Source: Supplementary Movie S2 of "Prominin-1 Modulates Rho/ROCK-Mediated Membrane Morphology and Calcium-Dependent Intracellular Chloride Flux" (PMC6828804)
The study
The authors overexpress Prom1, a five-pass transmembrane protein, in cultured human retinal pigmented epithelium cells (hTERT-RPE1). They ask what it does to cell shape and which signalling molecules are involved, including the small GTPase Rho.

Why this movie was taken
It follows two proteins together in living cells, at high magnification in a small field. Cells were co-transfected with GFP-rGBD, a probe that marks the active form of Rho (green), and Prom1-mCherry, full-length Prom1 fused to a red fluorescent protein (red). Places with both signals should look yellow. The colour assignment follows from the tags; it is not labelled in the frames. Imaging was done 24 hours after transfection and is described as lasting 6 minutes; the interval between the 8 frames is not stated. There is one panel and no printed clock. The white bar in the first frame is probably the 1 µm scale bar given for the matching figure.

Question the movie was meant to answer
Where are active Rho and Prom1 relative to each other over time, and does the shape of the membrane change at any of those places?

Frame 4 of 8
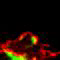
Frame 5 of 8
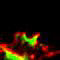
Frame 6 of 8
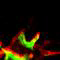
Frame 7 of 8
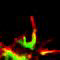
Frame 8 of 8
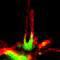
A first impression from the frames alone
Active Rho builds a shared base under two Prom1-rich processes; overlap is confined to the roots while Prom1 continues outward alone. Seen: GFP-rGBD fills the fold by frame 5, before either long process is clear. In frames 7 and 8 it dominates the base, overlaps Prom1 in the roots and fades to background distally, while Prom1-mCherry continues for more than 1 µm. Known: Rho can drive actin assembly through formins and contraction through ROCK, and Prom1 favours protruding membrane. Inference: Rho may act as a basal organiser of Prom1 processes rather than along their shafts, with activation at the root or inactivation further out. Alternatives are too little cytoplasm in the shaft for the soluble probe, and older fibres coming into focus.

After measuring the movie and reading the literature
Rho probe marks the roots of Prom1 processes
In one cell, a probe for active Rho fills a cup-shaped fold and the roots of two thin Prom1-coated processes but is not seen further out; the paper's free-fluorescent-protein control shows a similar fall, so the movie cannot show that Rho is switched off along the processes.

First, what is missing: this cell has no volume marker, membrane-tethered Rho sensor, z-stack or actin channel, and no other movie carries the Rho probe. Shaft inactivation and the role of Rho therefore cannot be tested here. Everything below rests on one fold with two processes.

The pattern is in the picture. Between frames 4 and 5 the fold's GFP-positive area goes from 24 to 96 pixels while Prom1 there barely changes. Cell-body GFP also climbs, so some of this may be focus or movement. By frames 7 and 8 two Prom1 processes stand on the arms of a GFP-filled U. In 2 of 2 processes GFP falls to 5-9% of the base, while Prom1 keeps 40-103%. Compression sharpened the edge in frame 8 but did not create it: frame 7 is smooth, injected green at one fifth of red would have been recovered, and the separate GFP panel in Fig. 4F stops at the same place. Clipping prevents calling the shaft Rho-free.

The outward loss has an ordinary explanation. The probe is soluble, and a single rGBD barely relocates in HeLa cells (PMC8445605). In the paper's free-YFP control, fibre contrast is about 11-13% of the cell rim at 2 µm and 7% at 4 µm; 38 of 38 crossings at 4 µm are below 30%. With Prom1-YFP 48 of 106 reach 30% or more. Against a clean reading, 58 of those 106 are faint too, and the controls are other cells with other scaling. S2's values are as low as free YFP or slightly lower, so some real Rho exclusion remains possible.

A neighbouring fibre also carries GFP for about 1 µm in frame 7, then fades outward, and constitutively active RhoA can lie along fibres (Fig. 4E). A faint detached red streak above the fold in frame 6 means at least one process may be coming into focus rather than growing. The cup moves 0.4 µm inward and its arms close from about 12 to 6 pixels; contraction is my inference from one event.

The better-supported part, Rho at the base where fibres start, is the paper's own claim: 25/31 initiations at Rho-plus-Prom1 sites and 0/36 at Prom1-only sites. Its model figure makes no root-versus-shaft distinction. What is left as new is the unremarked lack of probe in two shafts. Verdict: observation confirmed in one cell; basal presence published; basal-only active Rho untested, at about 13-20%.

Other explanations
1. Real basal confinement of active Rho, with none or switched off along the shaft (about 20%). For: the fold is bright before the processes are clear; paper counts 25/31 initiations at Rho+Prom1 sites and 0/36 at Prom1-only sites, which supports initiation, not shaft exclusion; 2 of 2 processes and the neighbouring fibre all fade distally. Against: free YFP fades similarly; the neighbouring fibre carries GFP for about 1 µm in frame 7 (max 235; mean G/R 0.33, against 0.02-0.04 in frames 1-4); constitutively active RhoA lies along fibres in Fig. 4E, though it is overexpressed and cannot be inactivated, so it shows only that Rho can enter.
2. Older fibres moving or coming into focus (about 30% as a contributor; can coexist with the others). For: in frame 6 a faint detached red streak (R 10-17 over cols 28-33, against 0-2 in frame 5) stands above the fold (Fig. 4F); the left process gains at least 3.6 µm within one interval; S1B has long straight, partly blurred fibres. Against: the right process appears continuous with the frame 6 arm, and the streak may be its first elongation.
3. Codec or display artefact alone (about 5%). Against: smooth frame 7 profile, injection test, Fig. 4F GFP panel.
4. Formin-driven actin assembly at the root: untested here; cytochalasin B did not block fibre formation in the paper, which weakens it.

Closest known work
Nearest: PMC6828804 (source; opened): same sequence; reports Rho with Prom1 at initiation sites. Left as new: only the unremarked absence of probe from the outer shafts, in 2 processes, without a volume control.
PMC8445605 (opened, passages): rhotekin-GBD probe; single eGFP-rGBD relocation hardly detectable in HeLa; improved sensor rises locally before edge retraction, with membrane control. Same probe family; no Prom1.
PMC4766498 (opened, passages): FRET RhoA gradient over micrometres at the edge, on during retraction; retraction fibres form. No Prom1, no shaft measurement in passages read.
PMC10967083 (opened, passages): CD133 review restating active RhoA at fibre initiation and likeness to retraction fibres.
PMC11405016 (opened, passages): Prom1 membrane bending and vesicles; no Rho localisation in passages read.
PMC6302171, PMC7380942, PMC8942371 (abstracts only): RhoA-mDia2 filopodia; RhoA-ROCK at the rear; high RhoA-GTP before retraction.

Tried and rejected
Compression as sole cause of the boundary: rejected. My own use of the neighbouring fibre as a plain counter-example: softened, because it too fades distally; it shows only that probe can extend about 1 µm into a fibre. Ridge segmentation in S1A/B: replaced because it picked up halo ripple around the S1A cell. Percentile shells: kept only as support, because they select bright pixels; per-crossing counts show a less clean separation. Searches for a published root-not-shaft Rho pattern gave no direct match.

